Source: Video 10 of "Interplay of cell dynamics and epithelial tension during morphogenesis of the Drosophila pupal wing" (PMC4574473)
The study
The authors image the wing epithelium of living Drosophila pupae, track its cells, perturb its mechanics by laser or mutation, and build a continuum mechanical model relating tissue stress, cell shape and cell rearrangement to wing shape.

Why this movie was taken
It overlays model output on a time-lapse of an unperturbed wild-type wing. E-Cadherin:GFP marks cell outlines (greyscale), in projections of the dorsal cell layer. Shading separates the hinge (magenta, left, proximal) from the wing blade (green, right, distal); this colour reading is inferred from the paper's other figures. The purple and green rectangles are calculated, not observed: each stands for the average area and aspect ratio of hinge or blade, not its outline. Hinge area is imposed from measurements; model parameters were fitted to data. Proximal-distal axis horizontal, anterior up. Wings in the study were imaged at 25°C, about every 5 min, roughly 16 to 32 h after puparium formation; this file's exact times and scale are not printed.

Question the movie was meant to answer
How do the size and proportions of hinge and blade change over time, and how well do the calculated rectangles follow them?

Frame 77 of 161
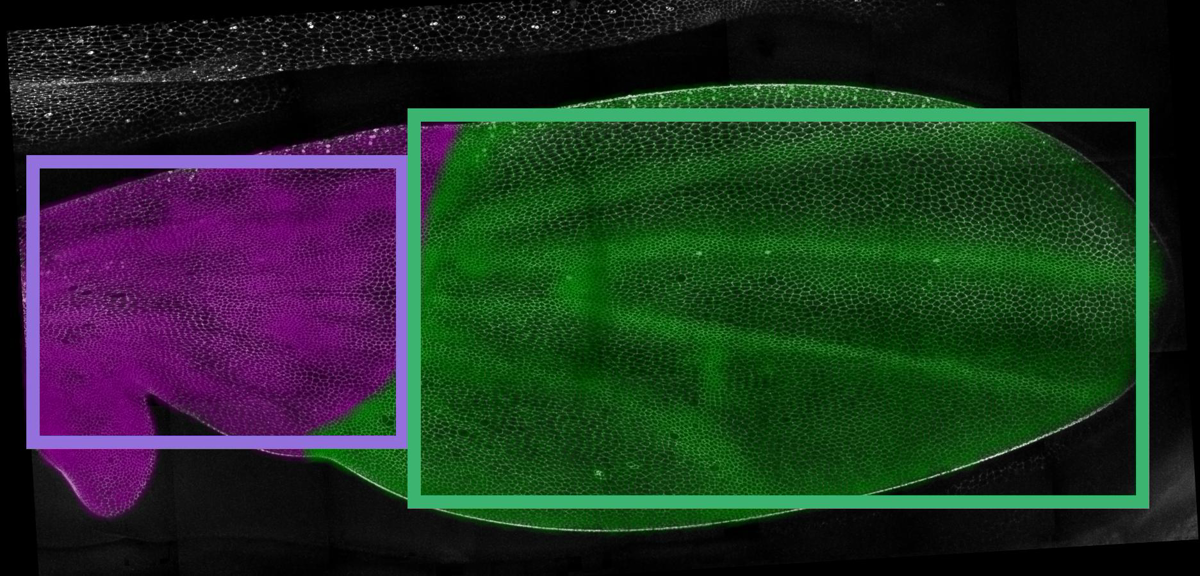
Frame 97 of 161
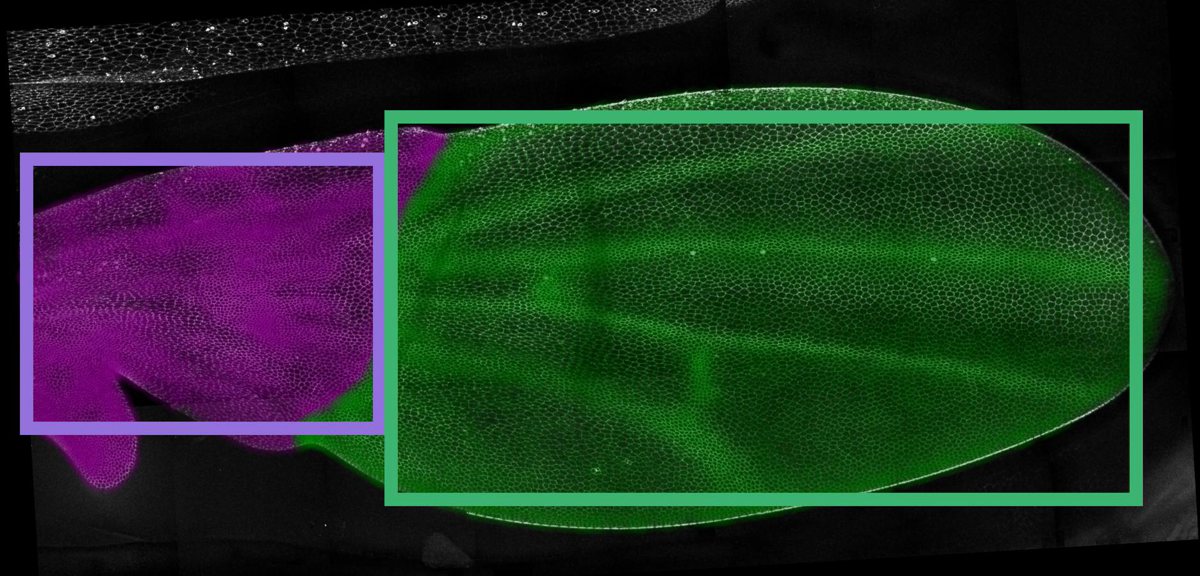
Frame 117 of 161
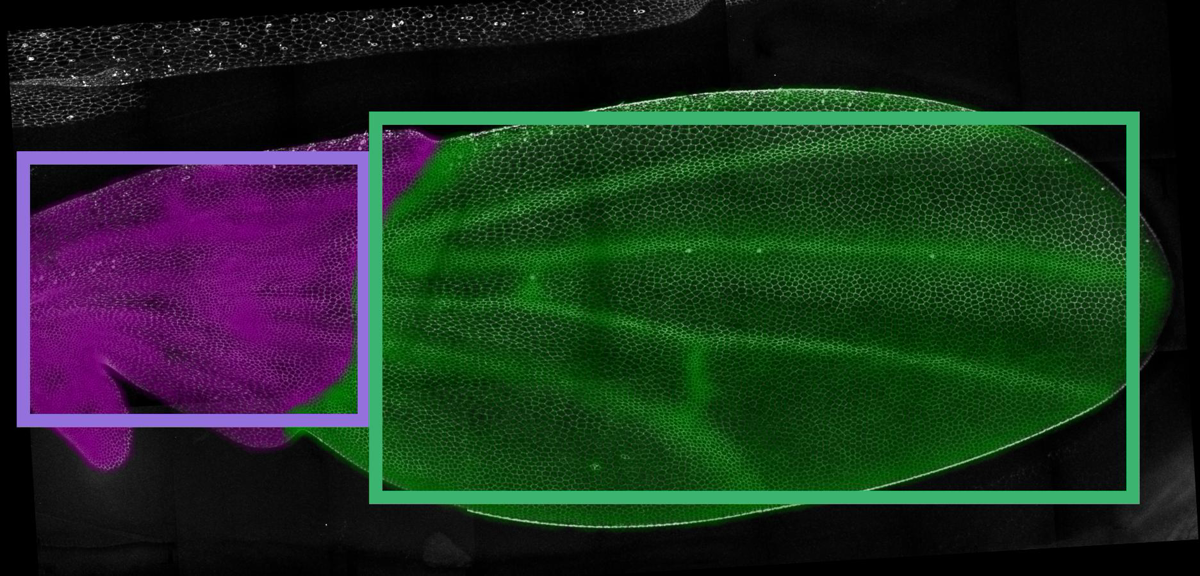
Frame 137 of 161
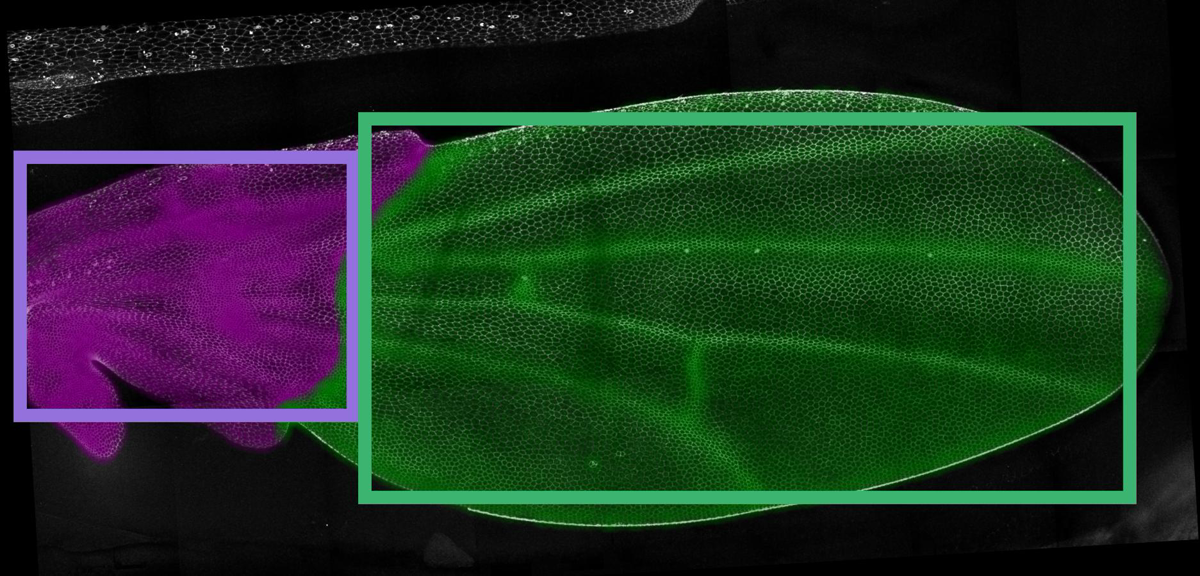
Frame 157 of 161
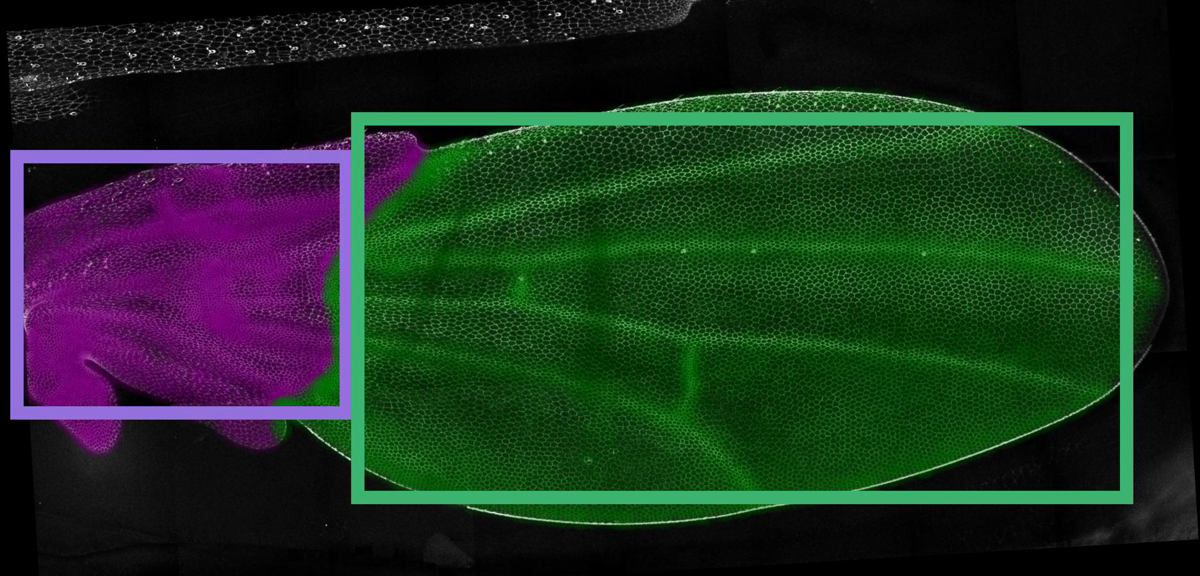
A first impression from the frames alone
A second posterior cleft forms late and isolates a rounded lobe, slightly on the blade side of the tissue boundary. Frames: the notes follow the proximal notch, already visible by about frame 14-19. At the hinge-blade junction the margin is still smooth around frames 42-60. It bends by about frames 74-83, and from about frame 92 a second indentation cuts off a rounded lobe. From about frame 119 a sliver shaded as blade lies on the lobe's distal edge, so the cleft sits within blade-assigned tissue and not exactly on the boundary. Established: the adult wing has an alula separated from the blade by a notch. Inference: this may be the alula being carved out, by local margin constriction or folding, or passively because the posterior hinge retracts past a blade margin held to the cuticle. It starts as overall hinge contraction slows, so it need not be a simple by-product of it. Two average rectangles cannot represent it.

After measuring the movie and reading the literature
Late alula notch, with an inward-moving floor
Late in fly pupal wing development a second notch forms at the rear edge where hinge meets blade and sets off a small rounded lobe, in all five wings examined; in the one wing tracked, the notch floor moved inward more than the edge on either side, but what pulls it was not tested.

First, what could not be tested: no tension, myosin or z-section data cover this site, and no movie opened has the posterior anchorage cut. The cause is therefore inferred.

What is seen is solid. At the rear edge of the pupal wing, where hinge meets blade, a second notch appears and sets off a rounded lobe. In the main movie the margin bends by 12 degrees at frame 42, 30 at frame 90 and 76 at frame 150, and the lobe overhangs the notch by about 25 pixels. The unmasked wild-type movie shows the same, so shading and rectangles are not the source. There a faint kink is visible at 21.3 hAPF, earlier than an obvious cleft.

It occurs in 5 of 5 wings: two wild type, one dumpy mutant, one cut free distally and one anteriorly. In the four wings measurable near their end the bend is about 70-88 degrees. So distal or anterior margin anchorage was not required in the single wing tested for each. The notch lies blade-side of the shading in three of four shaded wings and hinge-side in the fourth, so the first reader's offset does not generalise.

How it forms is less certain. In the one wing tracked, the notch floor moves 38-39 pixels inward, the lobe 24-25 and the blade margin 17-24. The margin hardly lengthens at the notch but by 15-30 percent over most of the rest. E-cadherin signal rises there while falling in the neighbouring blade. This favours a local pull or fold at the end of the bright hinge-blade interface. Against it, movement toward the body is greatest in the lobe (about 36 pixels, notch 32, blade 17-24), as simple hinge retraction would give; apical cell area at the notch does not shrink; and a fold would also look bright. I put the local pull at one half.

The main rival is passive: the paper's cartoon ends the margin Dumpy about where the notch is drawn, and the mutant keeps posterior attachments. Hinge contraction is at about half its initial rate when the kink starts and nearly over at the end, so timing does not decide.

The paper shows and draws the notch; a text search found no description, though its model figures were not opened. The alula is textbook anatomy, and six searches found no open paper on how its notch forms. Cutting the interface or the posterior-proximal anchorage at 22 hAPF would decide.

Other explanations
1. Passive, by patterned anchorage plus hinge retraction (0.4). For: Fig 2H draws Dumpy along the blade margin but not at the posterior-proximal margin, ending about where the notch is drawn; proximal displacement falls smoothly from lobe to blade. Against: dumpy-ov1 still makes the notch (1 of 1 wing), and the anterior displacement peaks at the notch rather than in the unanchored lobe. Not excluded: dumpy-ov1 keeps posterior attachments, and no wing opened had posterior anchorage cut. A combined form is plausible.
2. Tilt out of the projection plane (0.1 as main cause): no z-data. Cells stay resolved on both sides and background shows in the gap of the unmasked movie, so the gap is real in projection, but tilt may contribute. This is the first reader's own refutation test and it could not be run.
3. Segmentation, rectangle or shading artefact (under 0.02): excluded by unmasked v005 and v002.
4. By-product of whole-hinge contraction: it deepens while the rate falls, but tissue can lag, so timing does not exclude it; overlaps rival 1.

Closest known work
PMC4574473 (opened; nearest): same movies, shows and draws the notch; no timing, tracking or mechanism of it found. PMC7617321 (opened, passages only): hinge contraction and Ft-Ds in the distal pupal wing; nothing on this notch in the passages returned. PMC10843330, PMC3669132, PMC6035286 (abstracts only, not opened): pupal wing shape in PCP mutants, disc hinge folds, matrix remodelling. Six searches returned no open paper on how the alula notch forms. Left as new: its time course, its presence in the three perturbed wings, and the local displacement peak in one wing. Adult alula anatomy is textbook; older closed literature could not be searched.

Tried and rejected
Hull-defect depth: drifts with window edges and catches the proximal notch; replaced by bend angle and tip-apex depth. Automatic v005 angle before f76 and after about f155: wrong contour, discarded. Flow radius 9: forward-backward error up to 74 px, discarded; radius 14 kept. Tracks after f140 lag at the lobe tip; stretch after f140 not used. Apical constriction by cell area: no decrease, weak test. Posterior Dumpy arm as anchor of the apex: it meets the margin further distal. Tracking in dumpy-ov1: viewed only, not tracked.

